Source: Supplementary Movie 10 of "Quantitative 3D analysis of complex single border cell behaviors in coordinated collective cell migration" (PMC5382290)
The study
The authors film wild-type Drosophila border cell clusters moving between nurse cells in cultured egg chambers, and use software to segment, track and measure each cell in 3D.

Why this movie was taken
It maps the shape change of one border cell in a moving cluster. It is a computed reconstruction, not raw fluorescence. Cells were segmented from confocal stacks (PH-GFP membranes, histone-RFP nuclei; voxels rescaled to 0.33 µm). One cell is coloured by surface deformation between consecutive time points: hot is positive (extending), cold is negative (retracting). The grey surface is unlabelled, presumably the rest of the cluster. The colour bar has no stated unit and its range changes between frames, so the same colour can mean different values. The printed number is the time point; stacks were taken every 1-1.5 min (exact interval not given). No scale bar.

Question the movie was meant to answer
Where and when does the surface of this cell extend or retract, and how does its shape and position relate to the rest of the cluster?

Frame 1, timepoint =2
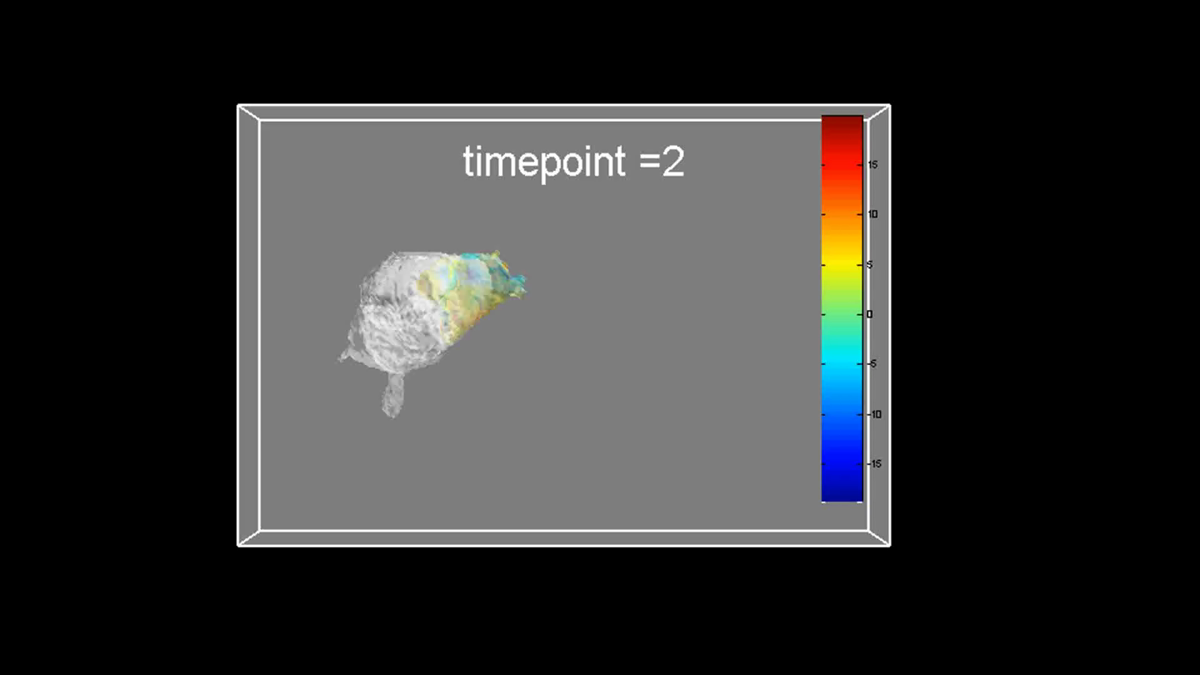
Border cells are a small group of follicle cells, typically six to eight around two non-motile polar cells, that leave the anterior epithelium of the Drosophila egg chamber and squeeze between nurse cells toward the oocyte. From other work, the oocyte's PVF and EGF-family ligands activate PVR and EGFR on the border cells. Rac-driven actin then builds protrusions, mostly at the front, E-cadherin grips the nurse cells and holds the cluster together, and myosin II helps retract protrusions and the rear. Cells also exchange positions, so leadership is temporary. This reconstruction asks where one cell's surface advances or withdraws as it travels with its neighbours.

The mapped cell now occupies one end of the cluster, broad where it abuts its neighbours and tapering to a ragged free tip. That is the shape of a probable leader, though no movement has yet shown the direction of travel. Its tip is mildly retracting while one flank below it extends moderately, so the cell seems to be reshaping or shifting sideways rather than lengthening; bodily displacement could give a similar map. The rest of the cluster is rounded but carries a slender finger and a shorter spike pointing elsewhere, so protrusion is not confined to the mapped cell.

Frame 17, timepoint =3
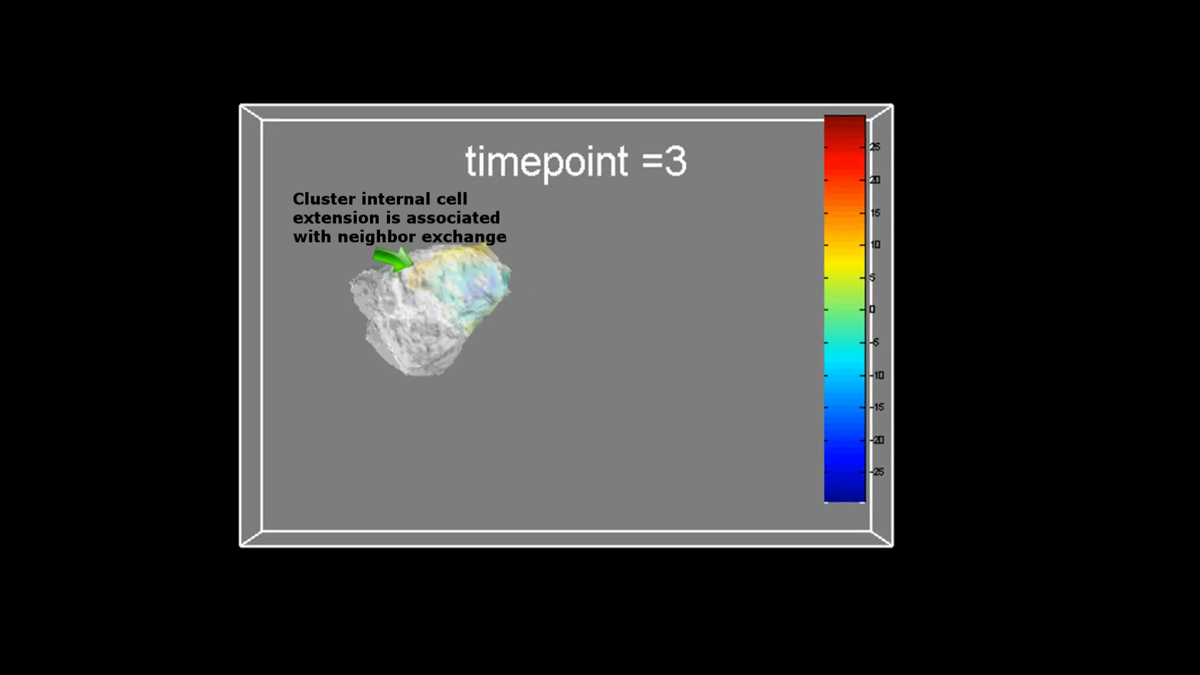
The mapped cell has pulled in its free end and is pushing into the cluster instead. Its ragged tip is now blunt, much of its exposed face maps as mildly to moderately retracting, and the edge against its neighbours extends by roughly 5-10 units, as does its upper margin. The authors mark this inner edge and link such extension to neighbour exchange. Probably actin pushes the edge between adjoining cells while E-cadherin contacts are remade, letting the cell swap partners without leaving the group. The swap itself cannot be seen, because the other cells share one unlabelled surface; neighbours shifting and pulling this edge could look similar.

The other cells have also lost their slender finger and spike and now form blunter lobes. Loss within one interval fits rapid retraction, perhaps myosin-assisted, though thin processes may also drop out of segmentation. The leader reading weakens: the tip has shortened, the previously extending flank now mostly retracts, and the cluster has not clearly advanced.

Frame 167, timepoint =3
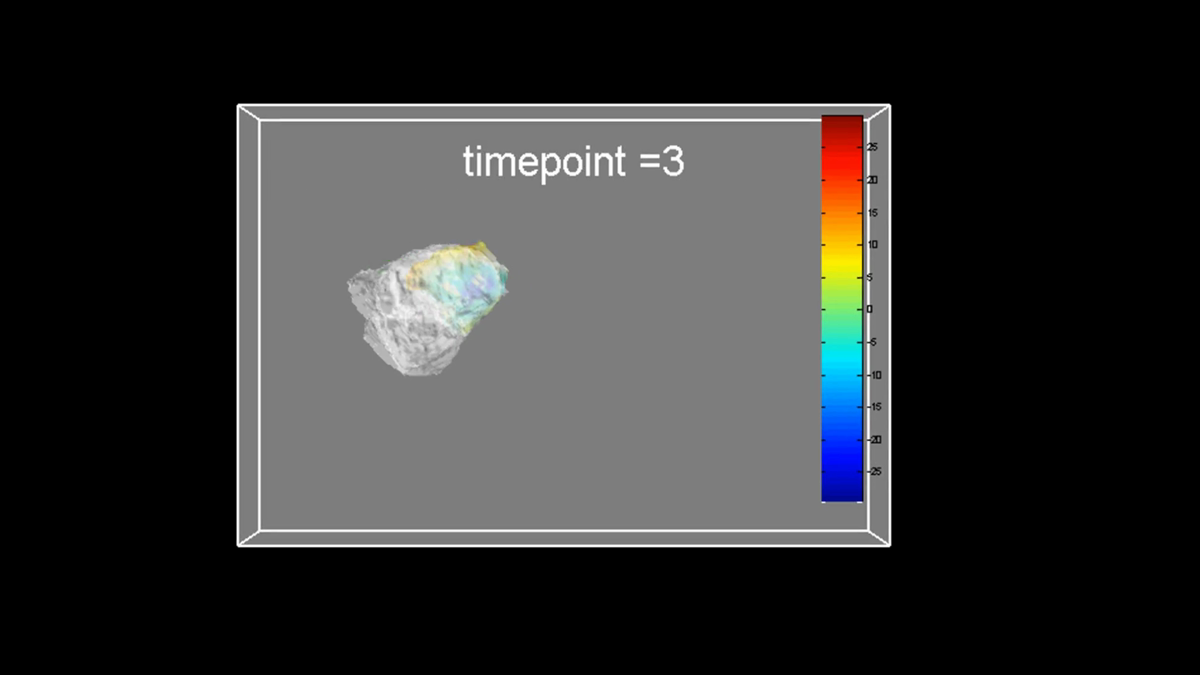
The border cells have not changed: this is still time point 3, with the same surface and the same deformation map, so no biological time has passed and the pause says nothing about how long the inward extension lasts.

With its upper margin now unobstructed, the mapped cell shows extension as one continuous band, running from the edge against its neighbours along that margin to a small pointed corner at the cluster's outer surface. Retraction is strongest in the middle of its exposed face. The earlier phrase "pushing into the cluster instead" was therefore too narrow, since the cell is also advancing where it is free of its neighbours. One-sided gain paired with loss elsewhere could mean that the cell is redistributing its volume as it changes contacts, but a small slide or rotation of the whole cell would look much the same. Neighbour exchange remains the authors' interpretation, not something visible here.

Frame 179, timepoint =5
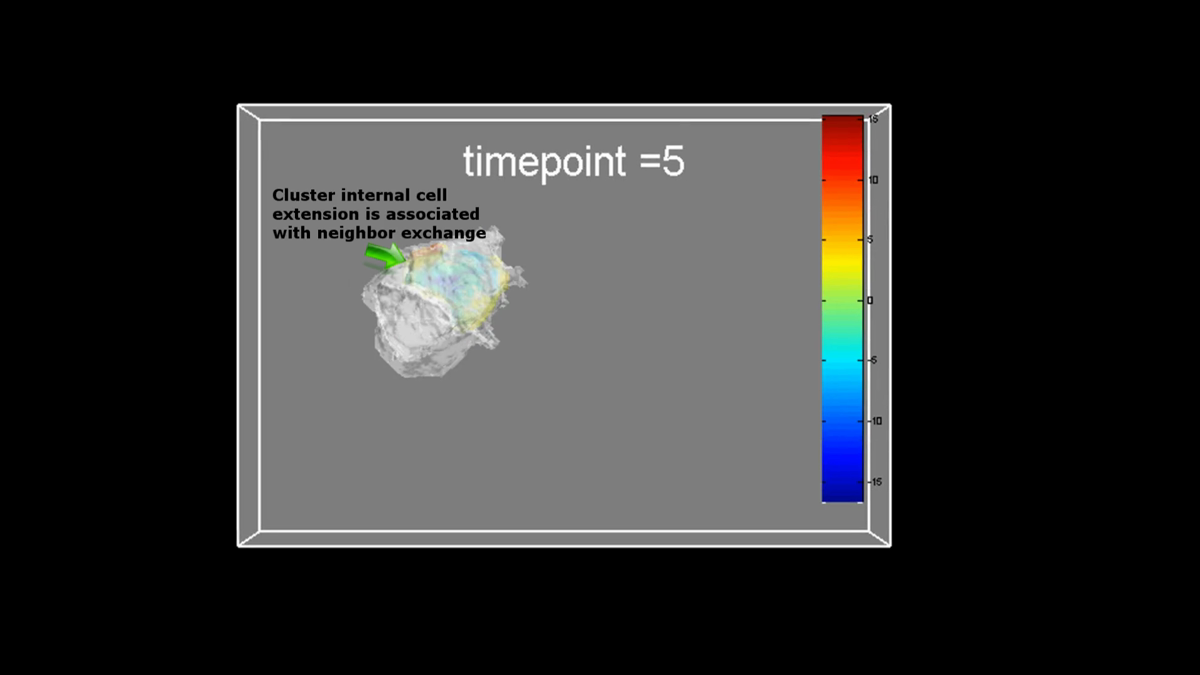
The mapped cell keeps extending at its inner upper corner while the rest of its surface changes from moment to moment. At time point 4 it expanded broadly, along the inner edge and most strongly low down beside its neighbours, and raised a short spike at its outer upper corner. By 5 its central face retracts, leaving strong extension at the inner corner, roughly 5-10 units, and a weaker rim on the outer flank. Sustained local growth amid such reversals suggests a maintained site, probably actin pushing along a contact being remodelled, which fits the authors' neighbour exchange without showing it.

Unlabelled surface now projects beyond the mapped cell as several ragged processes, one near the former spike. Neighbours may be reaching past it, or segmentation may have reassigned its protrusions. The cluster's opposite end has also drawn in, shifting the group modestly toward the mapped cell. That revives the idea that this is the front, though the mapped cell may not be its only leader.

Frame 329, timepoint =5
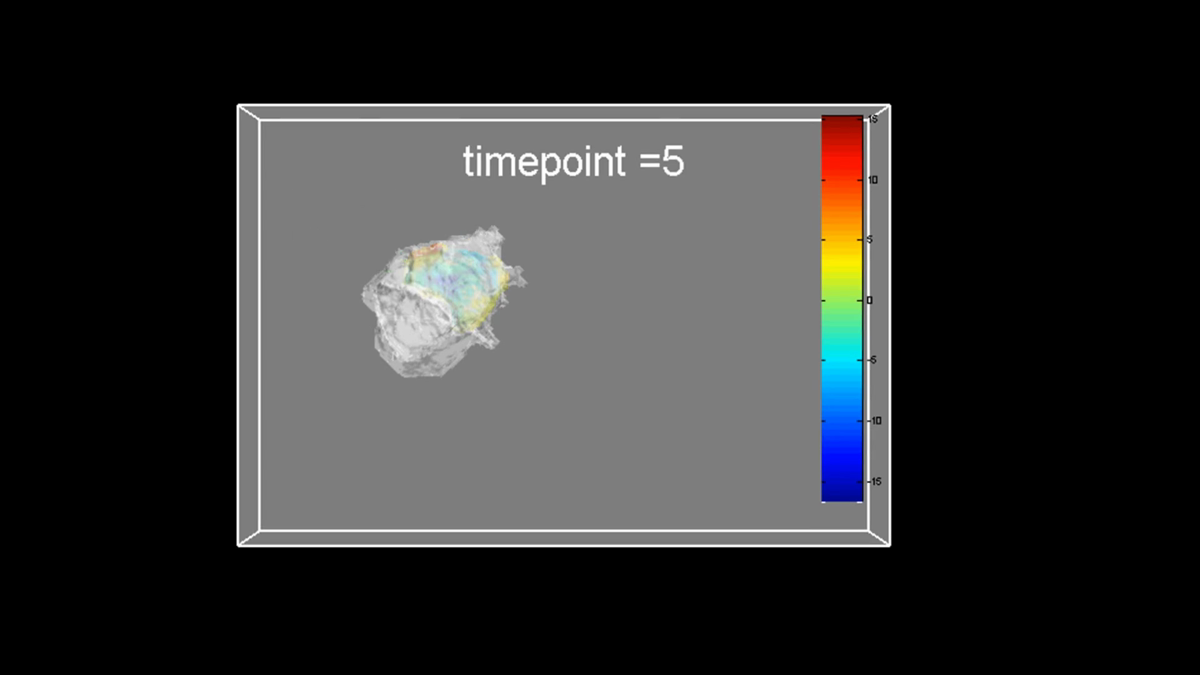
The border cells have not changed: this is still time point 5, with the same surfaces and deformation map, so the pause says nothing about how long the inner extension lasts.

With the upper margin now unobstructed, the mapped cell's strongest extension is a compact patch at its inner upper corner. Unlabelled surface borders this patch on the inner side and continues as a thin rim above it toward the ragged outer process. The corner therefore seems to be growing against or beneath neighbours rather than into free space between nurse cells, which supports the authors' description of it as internal. If so, the cell would probably be pushing along border cell contacts there, unlike a forward protrusion gripping a nurse cell. However, overlapping transparent surfaces in one view cannot prove contact, and a neighbour withdrawing could equally let this corner advance. No exchange of partners is visible.

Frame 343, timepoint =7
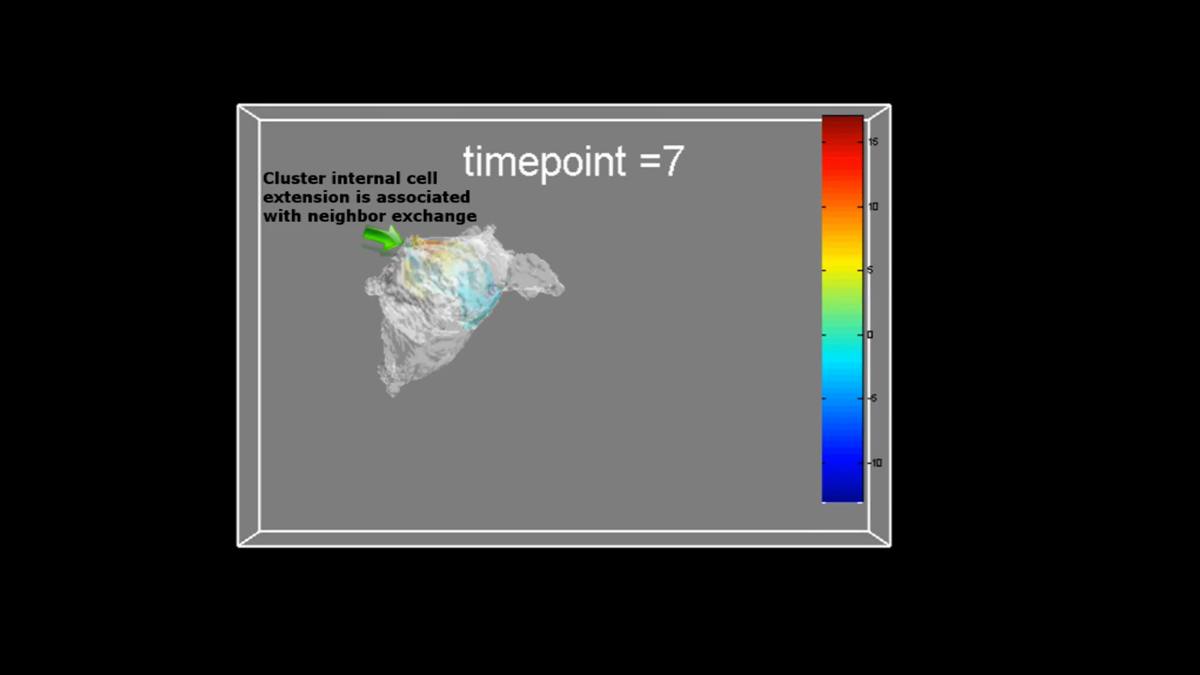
A neighbour overtakes the mapped cell on its outer side while the mapped cell shifts its extension inward. Unlabelled surface sends a process past the mapped cell's outer flank, slender at time point 6 and a broad paddle on a narrow neck by 7. In the authors' nuclear movie of what appears to be the same cluster (Movie 6), one neighbour's nucleus slides forward past the mapped cell's between 5 and 7. The process therefore probably belongs to that neighbour, and the mapped cell is losing the lead. Growth within about 2-3 minutes fits Rac-driven actin assembly. The opposite end draws into a knobbed tail, perhaps still held by adhesion, and the body advances very little, so the cluster is probably stretching or probing.

The mapped cell's centre extends strongly at 6. By 7, its upper margin (about 10 units) and inner edge (about 5) extend while its outer flank mildly retracts, as remodelled contacts or an inward slide would produce. Its inner corner now reaches the cluster's outline, so my earlier support for a strictly internal site was too strong. The grey surface hides the partners, but the changed order of nuclei supports exchange, although rolling of the whole cluster could contribute.

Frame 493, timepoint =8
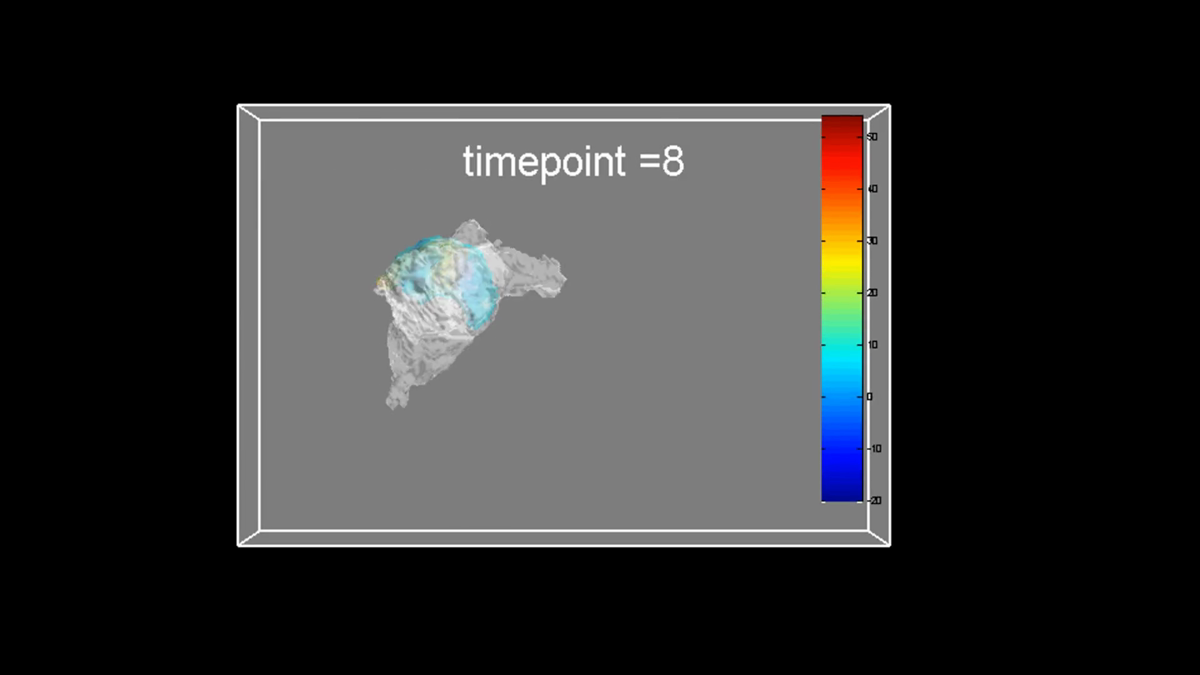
The mapped cell has spread over its neighbours' territory, the clearest sign so far that its contacts are changing. Its inner side now reaches a knob on the cluster's flank, across an area that was unlabelled at 7, and its tip there extends by roughly 25-30 units. The rescaled bar matters: most of the cell's face, including the outer flank that retracted at 7, now maps as mild extension of about 7, slowest (about 3) along the inner part of the upper margin.

Actin-driven spreading along border cell contacts, with E-cadherin junctions remade behind it, would fit the authors' neighbour exchange. Their nuclear movie supports this: two nuclei that lay behind the mapped cell's at 2 now lie ahead of it, one of them at the base of the neighbours' outer process. But the knob already existed at 7, so part of this large jump may be segmentation reassigning a neighbour's surface.

The neighbours' outer process keeps its reach while its neck thickens, suggesting a stabilized protrusion. The tail stays extended and the body shifts very little. The mapped cell's main growth points away from that process, further weakening its case as leader.

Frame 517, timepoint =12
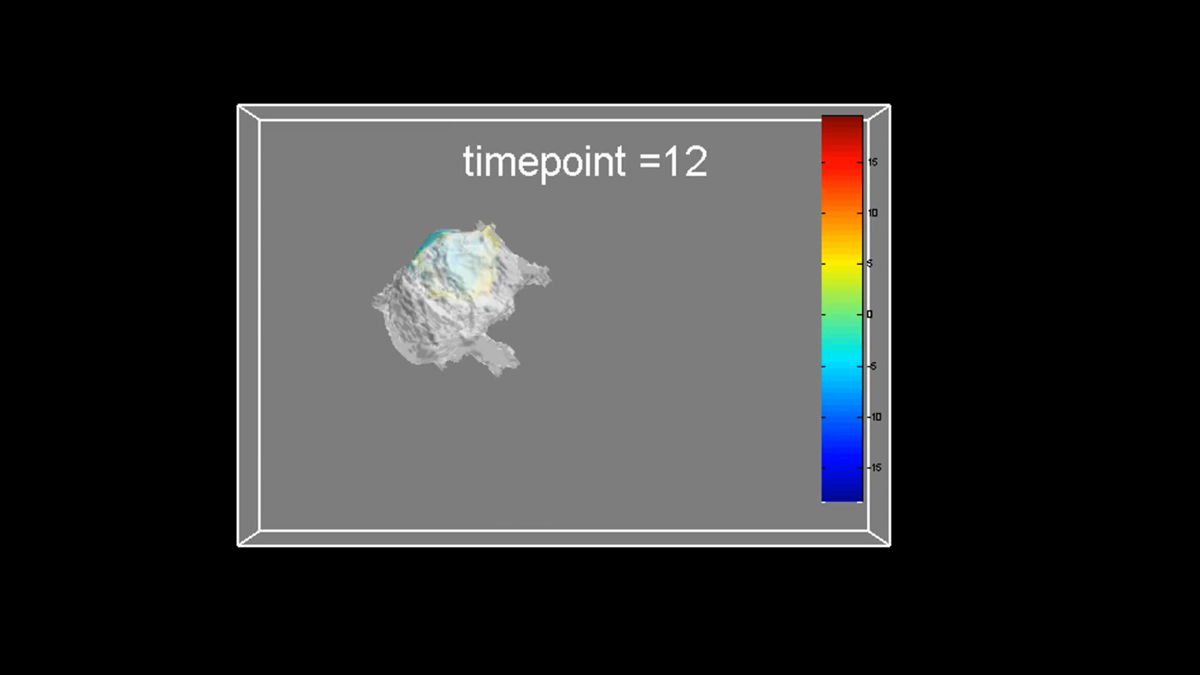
The mapped cell gives back the ground it took at 8 and becomes compact, while the cluster rounds up. At 9 it still extends by about 10 units along its upper margin and in a lobe over its neighbours. That lobe mildly retracts at 10 and is gone by 11, when the inner margin withdraws by about 2-5 units as the outer upper corner extends by about 10-15. By 12 the rescaled bar shows only small changes, and unlabelled surface covers the inner flank. Actin pushing at the outer corner and myosin-assisted retraction opposite could shift the cell this way, though segmentation may exaggerate the swing.

The neighbours' tail lengthens slightly, then collapses at 10-11, probably as adhesion releases, while a separate process sprouts and thickens from the cluster's far side. The long outer process narrows and shortens, so it was less stable than I suggested. The territory gained at 8 is lost, yet in the nuclear movie the mapped cell's nucleus stays behind that process's probable owner through 11, so the new order outlasts the spread; overlapping nuclei hide it at 12. Both ends draw in while the body moves forward by only about a twentieth of its width, so this looks like compaction more than advance.

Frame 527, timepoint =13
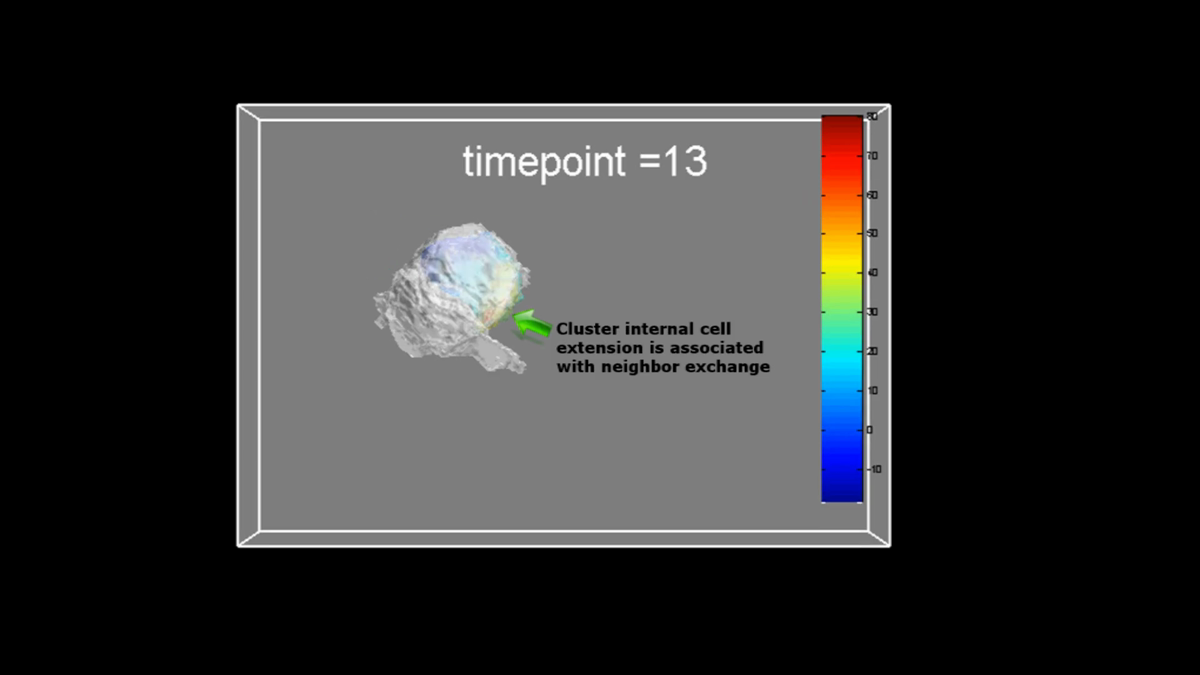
The mapped cell pushes into neighbour territory again, far more strongly, but from the flank opposite its spread at 8. Its outer, lower side spreads across an area that was unlabelled at 12 and reaches the notch beside the lower process. A patch at the arrowed edge maps at roughly 50-60 units and the rest of that edge at about 20-40. Its upper inner part is close to zero on this enlarged scale, and its inner boundary follows a short way, so the cell lengthens and also shifts toward its outer side. Actin-driven spreading while E-cadherin contacts are remade could do this. Unlabelled surface now also rims the previously exposed upper margin, so the cell's surroundings change on two sides, as the authors' neighbour exchange requires.

A neighbour withdrawing could also make room: the process beyond this flank shrinks to a stub, while the lower one persists. Crossing so much of the cluster in one interval is very fast, so segmentation may have reassigned a neighbour's surface. In the authors' nuclear movie, however, the mapped cell's partly hidden nucleus appears to move the same way, as the nucleus that lay ahead of it at 11 slips back. That favours a real change of position.

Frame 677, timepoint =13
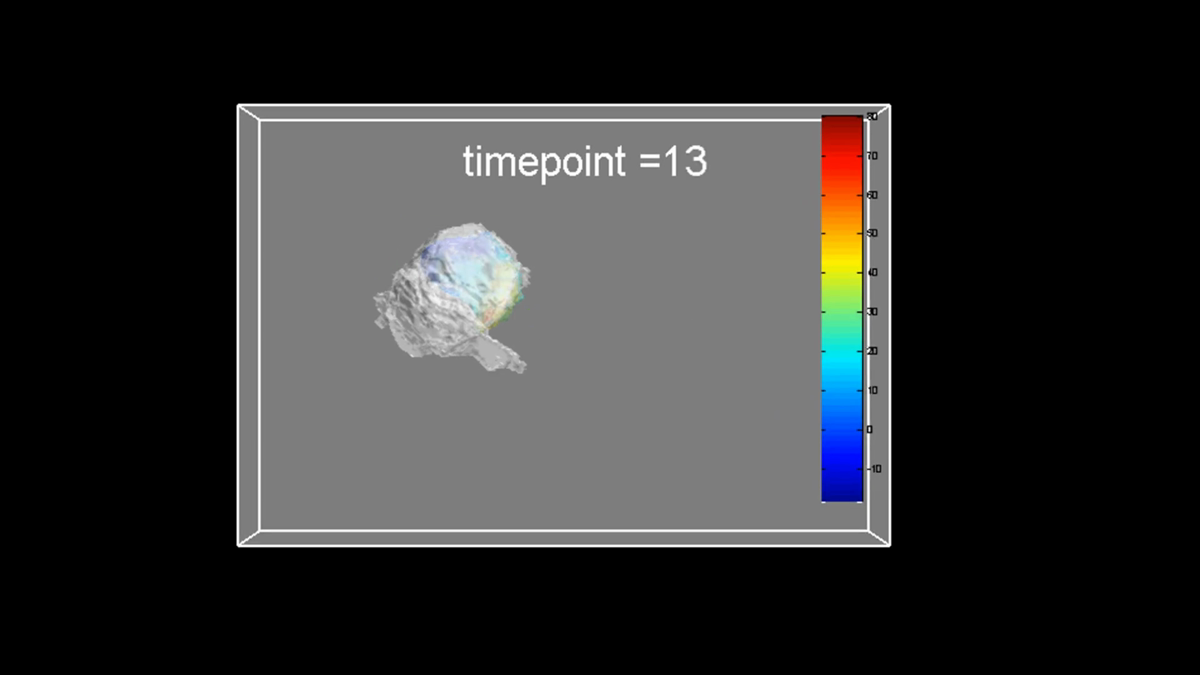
The border cells have not changed: this is still time point 13, with the same surfaces and deformation map, so the pause says nothing about whether the new extension lasts.

With the lower flank now unobstructed, the mapped cell's gain is clearly graded. It peaks in a small patch beside the base of the neighbours' lower process, falls to roughly 20-40 units along the cluster's outline, and fades toward the opposite upper part, where darker spots are near zero or very slightly retracting. A peak beside a neighbour fits actin pushing along a contact being remodelled, but the extending flank also reaches the cluster's outline, so "internal" describes only part of it. A segmentation boundary moved into a neighbour's territory would also give its largest values there. The map alone cannot say which partners were lost or gained.

